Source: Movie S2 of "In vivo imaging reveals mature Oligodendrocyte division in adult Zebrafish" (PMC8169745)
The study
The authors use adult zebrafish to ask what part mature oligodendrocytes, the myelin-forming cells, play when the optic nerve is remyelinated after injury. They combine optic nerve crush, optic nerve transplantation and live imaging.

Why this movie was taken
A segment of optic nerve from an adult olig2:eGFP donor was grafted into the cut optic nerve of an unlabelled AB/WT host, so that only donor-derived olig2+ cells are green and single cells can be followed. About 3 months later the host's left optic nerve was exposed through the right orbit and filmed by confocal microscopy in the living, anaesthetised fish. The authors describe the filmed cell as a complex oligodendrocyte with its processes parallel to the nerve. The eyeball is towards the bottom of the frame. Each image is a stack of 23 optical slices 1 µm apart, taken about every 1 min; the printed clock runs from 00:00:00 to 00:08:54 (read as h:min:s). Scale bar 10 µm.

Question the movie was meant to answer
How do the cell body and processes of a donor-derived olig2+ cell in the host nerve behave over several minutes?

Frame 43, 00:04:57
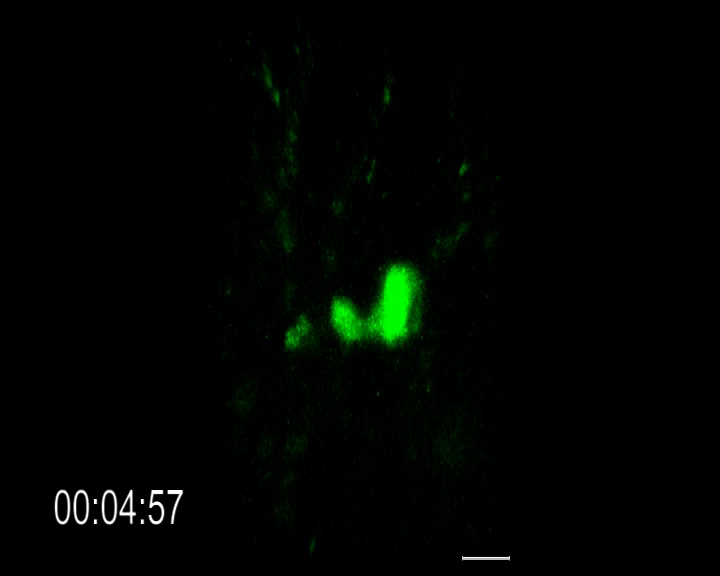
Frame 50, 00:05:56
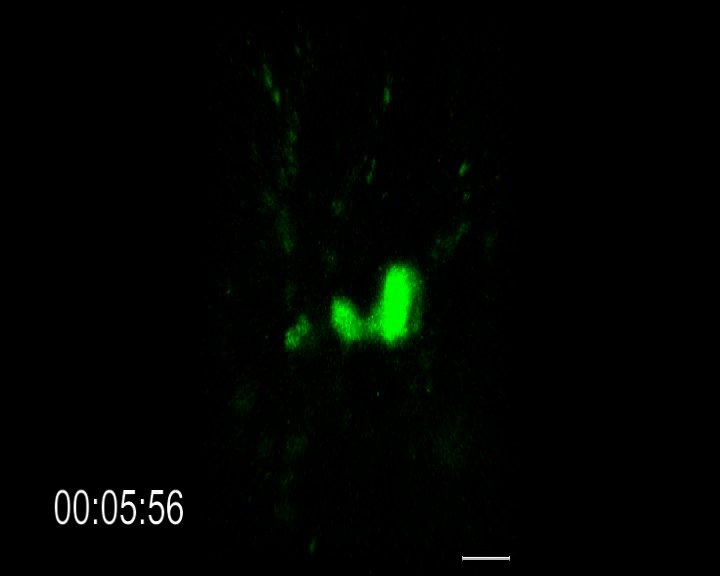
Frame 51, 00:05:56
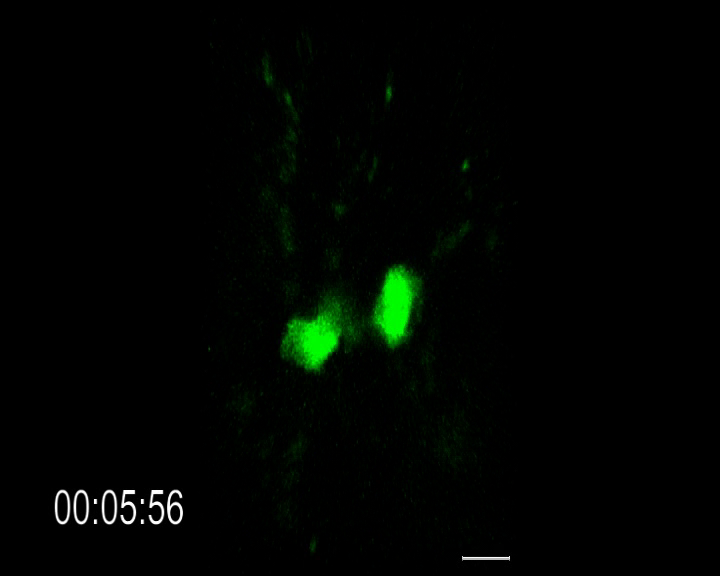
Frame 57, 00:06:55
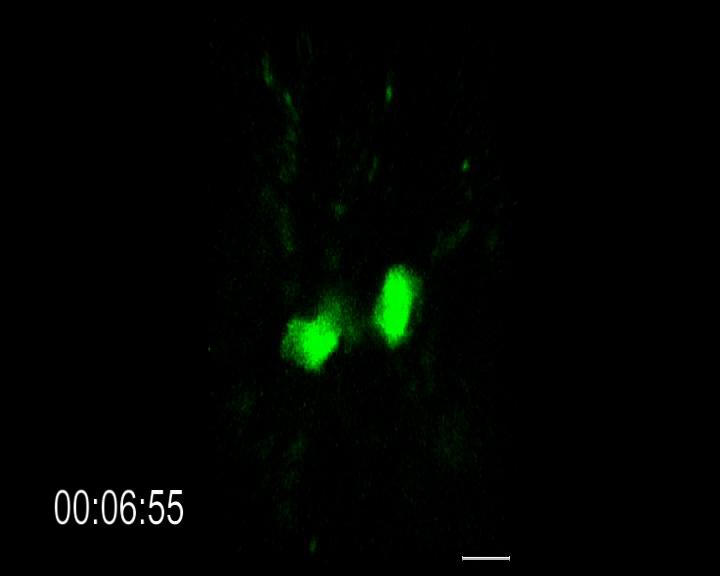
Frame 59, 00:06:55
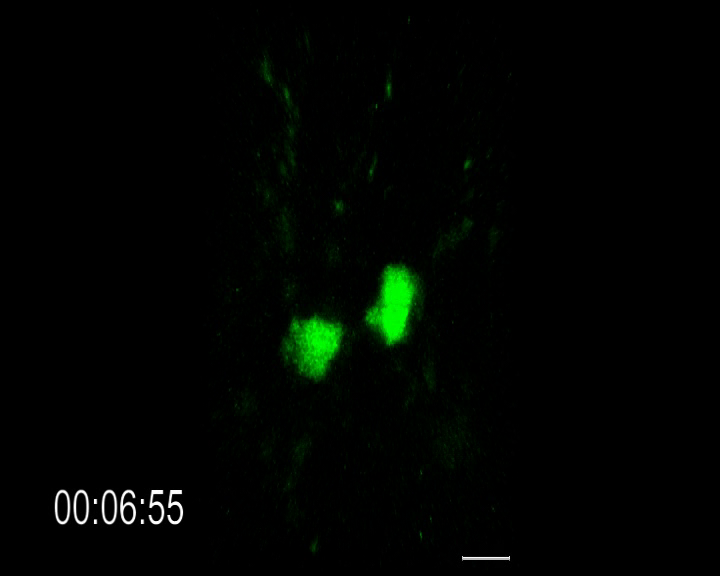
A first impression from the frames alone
A second soma-sized olig2:eGFP body appears in about one minute, then stands apart from the original cell. Seen: at 00:04:57 there is only a 7 µm patch bridged to the cell and a small outer patch. In the next fresh stack (00:05:56) a body about 11 by 8 µm with a core nearly as bright as the soma is present. By 00:06:55 a dark gap separates it from the column, and it lasts to the end. The notes record that the column loses area and saturated core while total labelled signal rises by about 30%. Established: a mature oligodendrocyte is normally regarded as a postmitotic, fixed cell, so sending out or splitting off a soma-sized mass would be unexpected. Inference: candidates are bulk cytoplasm or nuclear transfer along a branch, the end of a division, a second donor cell rolling out from beneath the first, or a phagocyte carrying eGFP. The rise in total signal and the two bodies' combined size favour a separate cell; the bridge and the column's loss favour transfer or splitting. The frames do not decide.

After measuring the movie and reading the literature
Second cell-sized body separates from a myelin-forming cell
In one cell filmed once, a green body nearly as big as the cell bulges out of a myelin-forming cell in a living fish's optic nerve and stands apart within about three minutes; the authors already publish this as cell division, and the film cannot tell division from a second cell sliding out.

The decisive tests cannot be run here: the original slices, a nuclear label and a macrophage reporter are not in the files. What follows rests on one event in one cell, seen in nine stacks.

The event is real. A dim shoulder spreads from the lower side of a bright donor-derived cell, becomes a bridged appendage, and then a nearly soma-sized body stands apart. Above level 150 there is no second body in frames 34-42, a 563-pixel appendage in 43-50, and a 1377-pixel body in 51-58; the level at which the two join falls from 110 to 35 and then to near background. Surrounding fibres keep their pattern and brightness, so a gross refocus or splice does not explain it. It is less sudden than first reported, because it has precursors in earlier stacks, and the printed clock runs about one interval early against the published figure.

It is not new. The text walks through this film, Fig S2 marks the neck and body, and the paper presents it as asymmetric division of a mature oligodendrocyte. Movie S1 (one event, same animal) and Movie S3 (two events, retina) show similar partings.

The mechanism is untested. None of the three movies has a nuclear label, and no rounding is seen; the authors note the contrast with larval precursor division. Displayed signal rises by 26% at the end and 42% at peak, hinting at extra material, but the soma is saturated. A volume proxy is 1.27 times the start at a low threshold and 1.17 to 0.89 at levels 100 to 180 in stack 8. In Movie S1 the same proxy is 0.91 to 0.95 at levels 100 to 150 across the separation. Those results count against a second cell coming into view and fit one mass splitting, whether by division or by displaced cytoplasm.

On the other side, one pair of olig2+ bodies in Movie S3 looks joined, parts, touches and parts again, so a bridge followed by a gap does not prove division. The shoulder emerges from below, and the body shifts by about 6 µm in one stack against a published mean of 1.6 µm per minute. I lean only weakly to a second labelled cell sliding out (38%), over division (28%), displaced cytoplasm or a bleb (21%), a phagocyte (9%) and an artefact (4%). Interest is low: the event is the published result and the added caution is interpretive.

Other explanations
1) Asymmetric division of a mature oligodendrocyte (authors' claim), about 28%. For: bridge then gap, near-conserved volume proxy at middle thresholds here and in S1, 1 BrdU+ process-bearing retinal cell (Fig 4f-i) and 1 two-nucleus olig2+ cell at 5 dpt (Fig 2a-c). Against: 0 of 3 movies carries a nuclear label; no rounding; separation over 1-3 min; neither fixed cell is the filmed one.
2) Cytoplasm or nucleus displaced, or a bleb shed, from one stressed cell, about 21%. For: same conservation data; the body dims and its area >150 falls 25% from stack 7 to 9; surgical exposure. Against: nearly soma-sized and compact; fibres stable.
3) Phagocyte carrying eGFP, about 9%. For: fast shift; the paper shows microglia/macrophages taking up myelin at 7 dpi (Fig 1b). Against: as bright as the soma with no visible uptake; that figure is at 7 days after crush, not 3 months after grafting; no label in the film.
4) Focus jump, drift or splice, about 4%. Against: steady fibre pattern and signal. Local depth movement is not excluded.

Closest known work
Nearest: PMC8169745 (source, opened): the same cell and event, published as asymmetric division of a mature oligodendrocyte. Nothing in the observation is left as new; only a caution about mechanism is added.
PMC6104045 (opened in part): asymmetric division of mouse OPCs, from paired fixed daughters with EdU and fate markers; progenitors, not mature cells, and with a proliferation label.
PMC7292648 (opened in part): repeated in vivo imaging of mouse cortex; the few oligodendrocytes surviving cuprizone did not contribute substantial new myelin. Other species and timescale.
PMC8473979 (opened in part): olig2+ OPC tracking in larval zebrafish; the passages read gave no speed to compare.
PMC5355571 (opened in part): not informative here.
Kirby 2006 and Lust & Wittbrodt 2018: cited by the source, not opened.

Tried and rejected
Focus jump or splice: no break in fibre pattern or signal. Sub-minute kinetics: not possible, nine distinct stacks only. Signal rise as proof of a second cell: rejected; the soma is saturated, and the volume proxy runs from 1.27 to 0.89 with threshold in stack 8 and down to 0.62 at level 200 in stack 9. Capping the grey level at 60-255 keeps a rise of 1.30-1.40 in stack 8, but this is projected area, which also grows when one mass splits. S1 volume proxy: +35-41% before separation at levels 60-80, but conserved at 0.91-0.95 at 100-150, against a second cell coming into view there. An earlier fixed box gave about 12% rise because it cut off the body. Single-landmark tracking was noisy. The S3 touch-and-part measure failed or may pick two peaks in one body at some frames, so I rely on it only with the images. Ten literature searches returned no independent live film of mature oligodendrocyte division.

